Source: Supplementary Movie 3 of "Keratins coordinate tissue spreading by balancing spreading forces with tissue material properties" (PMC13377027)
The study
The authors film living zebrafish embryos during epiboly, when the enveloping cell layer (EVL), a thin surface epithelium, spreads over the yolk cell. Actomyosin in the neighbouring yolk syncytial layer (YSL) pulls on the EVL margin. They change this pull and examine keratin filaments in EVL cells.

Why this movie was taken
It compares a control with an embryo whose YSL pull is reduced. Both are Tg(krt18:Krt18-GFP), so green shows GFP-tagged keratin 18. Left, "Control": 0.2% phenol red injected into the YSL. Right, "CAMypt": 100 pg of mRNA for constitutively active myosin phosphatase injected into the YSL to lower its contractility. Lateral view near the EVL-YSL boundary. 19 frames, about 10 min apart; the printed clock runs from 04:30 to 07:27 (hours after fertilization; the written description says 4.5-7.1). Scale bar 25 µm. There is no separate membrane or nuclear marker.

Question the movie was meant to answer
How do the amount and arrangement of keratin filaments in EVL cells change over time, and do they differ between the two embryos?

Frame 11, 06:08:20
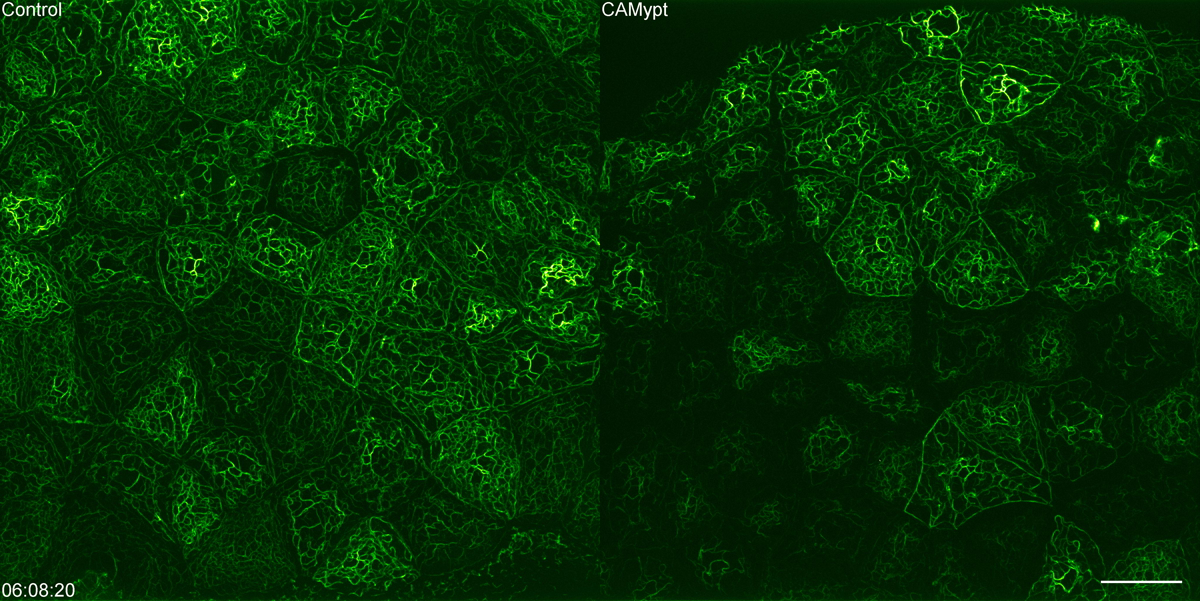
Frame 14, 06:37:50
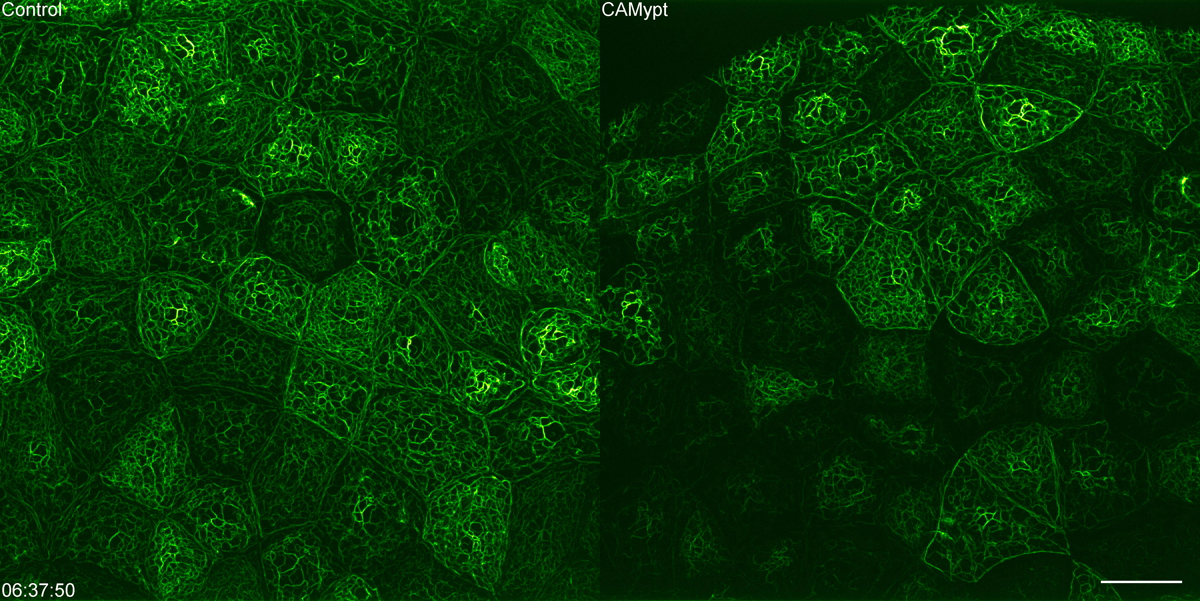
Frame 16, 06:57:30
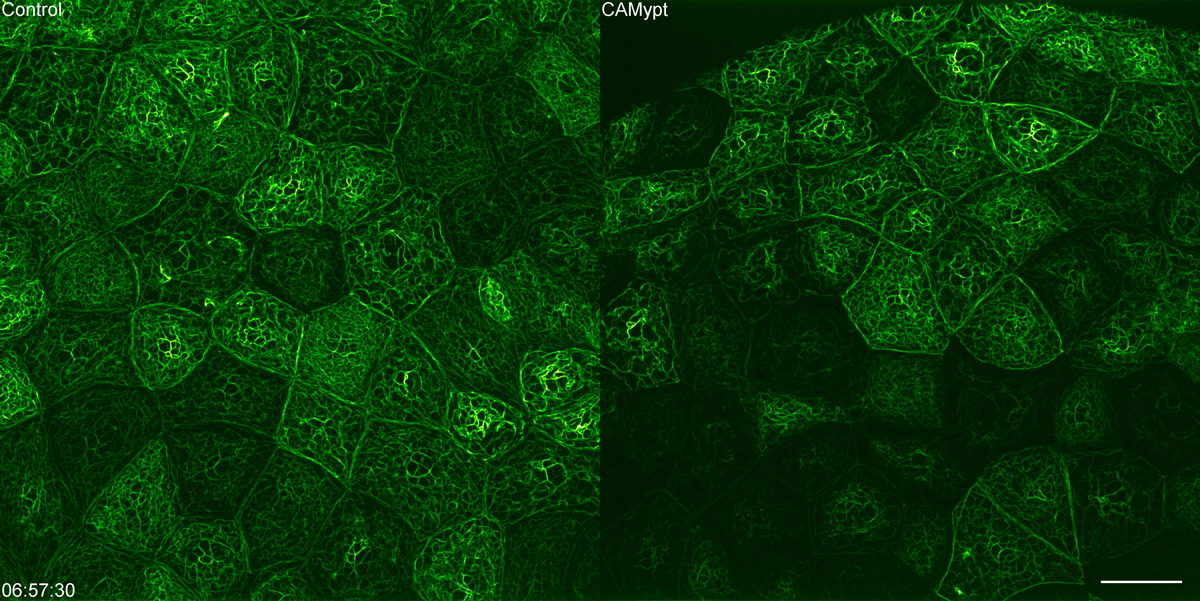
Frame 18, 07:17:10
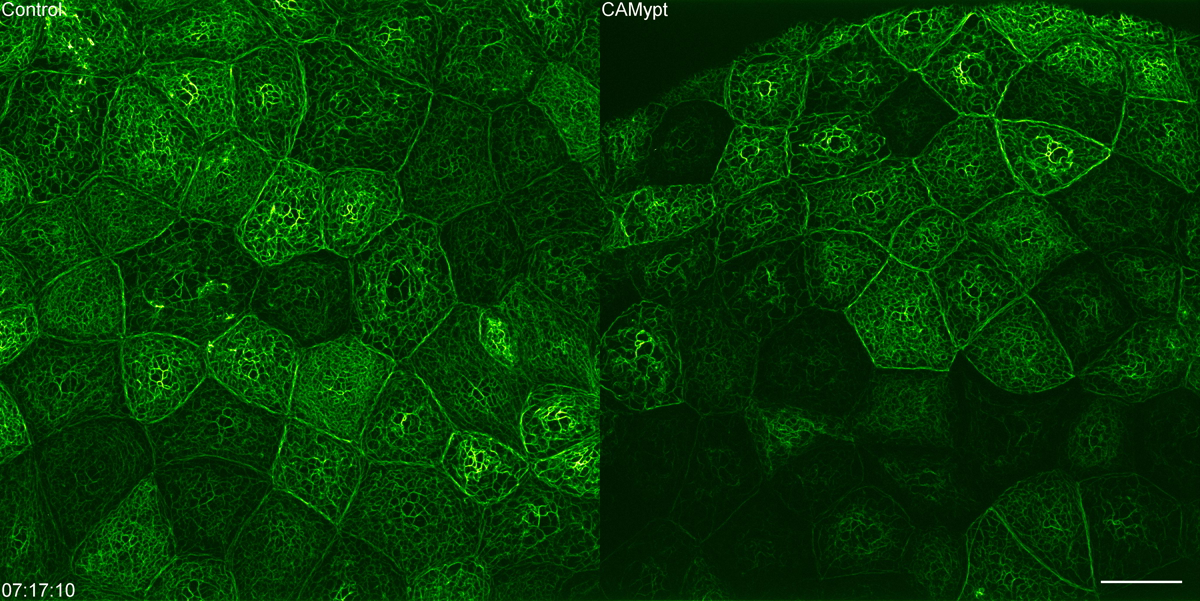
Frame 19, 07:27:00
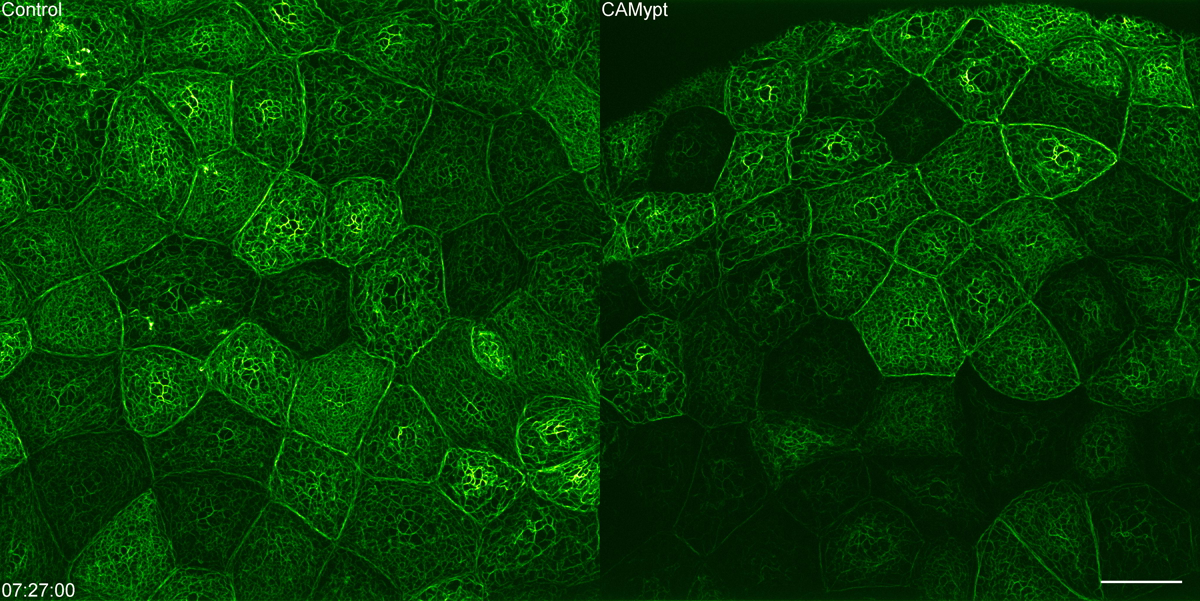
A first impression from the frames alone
A small wedged cell face condenses a dense Krt18 network instead of spreading. Seen: at 06:08 this patch is a faint oval with an indistinct outline. By 06:57 it is a bright, narrow lens with closely packed filaments, and by 07:27 it is shorter and rounder with a clear rim. Neighbouring faces stay large and sheet-like. Inference: it could be an EVL cell losing apical area before delamination, a deeper cell inserting into the surface, or a small daughter face that remains compressed. Its network concentrates rather than dispersing, so keratin may mark cells that are leaving or entering the sheet. No expulsion is seen, and a fold or overlap of two cells could look similar.

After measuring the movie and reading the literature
A tiny bright cell face brightens without shrinking
In one control fish embryo, one very small lens-shaped patch between large surface cells gains keratin signal for 80 minutes but does not shrink or disappear, so the movie gives no evidence that a cell is leaving the sheet.

Limits first. This is 1 object in 1 embryo, in one projected keratin channel. Whether it is a cell of its own, and how it became small, cannot be tested here.

Claim. A small lens-shaped face in the control was said to condense its keratin network, becoming narrower, then shorter and rounder, perhaps as a cell leaves or enters the sheet.

What is there. The lens is visible in 9 of 9 frames from 11 to 19. A ring-like mesh landmark and a curved left rim persist. It brightens 2.0-fold in a tracked box, more than 8 of 8 hand-picked patches, but within the panel's spread: median 1.46-fold, 95th percentile 2.04-fold over 153 tiles. Relative to its surround the gain is about 1.15-1.2-fold. It is at the upper end of a tissue-wide rise.

What is not there. None of 3 measurements shows shrinkage. Half-maximum area goes from 72-77 um2 at frames 12-13 to 82-99 at frames 18-19. A hand outline grows from 79 to 132 um2. A mesh fit gives 1.06-1.13, inside the range of five other cells, 0.90-1.25. They disagree on growth, so 'does not spread' is no safer than 'spreads a little'; the hand outline even matches or exceeds the sheet's mean growth in Fig. 1E. 'Shorter' amounts to 4% in the last step; 'rounder' is slight widening. The rim is present from frame 11.

The beginning is hidden. At frames 10-11 the control panel jumps in brightness, while most CAMypt cells vanish and return (supplied frames). A re-set focal range is likely, so first appearance at frame 11 is not a biological event.

Explanation. I favour a small exposed face of a keratin-rich EVL cell maturing like its neighbours, about 60%. Its own central mesh supports this. The missing right rim, the left rim continuing as the neighbour's boundary, and an area near 130 um2 against a mean near 1000 um2 speak against it. A fold or overlap remains at 25%: the lens's brightness overlaps the sum of two layers, though its gain exceeds both neighbours'.

Leaving the sheet is not supported. Dorsal forerunner cells shrink their apical faces as they leave (PMC8460252); the lens does not. Movie 5's saturated sliver looks different, but what it is remains unproven. Movie 1 has small bright faces that persist.

Paper and literature. The source plots the general keratin rise and shows bright and dim cells; its review file counts 0-1 extrusions in control clones. Small EVL apices are known from rab25 mutants. What is left is one anecdote of low interest.

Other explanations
1. Fold or overlap of the two large neighbours in projection: about 25%. For: one-sided rim, lens shape along their boundary, single projected channel. Against: the mesh keeps its pattern for 80 min and gains 2.0x while those neighbours gain 1.22x and 1.08x. At frame 17 the inside is mostly 92-143 against about 40-55 on either side; two layers would sum to about 80-110, so brightness alone overlaps this rival and does not exclude it.
2. EVL cell delaminating or extruding: about 7%. For: small size, high keratin. Against: no area loss in 80 min, no disappearance. Movie 5's sliver, a possible extrusion or debris (up to 50% saturated pixels), looks different, but its identity is not established, so it is not a proven positive control. A stalled apical attachment is possible.
3. Deep cell inserting: about 3%. For: the outline may grow. Against: a dense Krt18 mesh is present at first sight; that deep cells lack this reporter is inference.
4. Focus or display artefact as the whole explanation: about 5%. It accounts for the sudden appearance at frame 11 and perhaps early outline growth, but not well for the local gain at frames 13-17.

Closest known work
Nearest: PMC13377027 (source, opened in passages and figures): the same rise of Krt18 with time, averaged over cells and linked to spreading. Left as new: only one example of an unusually small face taking part in that rise.
PMC8034978 (Rab25, opened in passages): wild-type EVL apical areas 750-1750 um2; mutants have round cells with reduced apices, some from multipolar division, and basal extrusions. Same: small EVL faces. Differs: mutant, no keratin imaging in the passages read.
PMC8460252 (dorsal forerunner cells, opened in passages): EVL cells shrink their apical area while moving beneath the sheet and keep small attachments for long periods. Same: small face among spreading neighbours. Differs: those faces shrink and are followed with ZO-1; the lens does not shrink.

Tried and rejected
First script failed on an import, rerun as a check. Tracking before frame 11 failed. The automatic outline clips the left rim in some frames, so hand outlines and a mesh fit were added; they agree on no shrinkage but not on the amount of growth. The same outline on Movie 5's sliver jumps between two bodies at frames 15-16 and its area rises overall (27->61 um2), so it could not serve as a shrinkage control; only its look and saturation were used. Searches for keratin in extrusion and Krt18 heterogeneity in the EVL found no direct match. Not possible: z-sections, membrane outline, cell height, total keratin per cell.

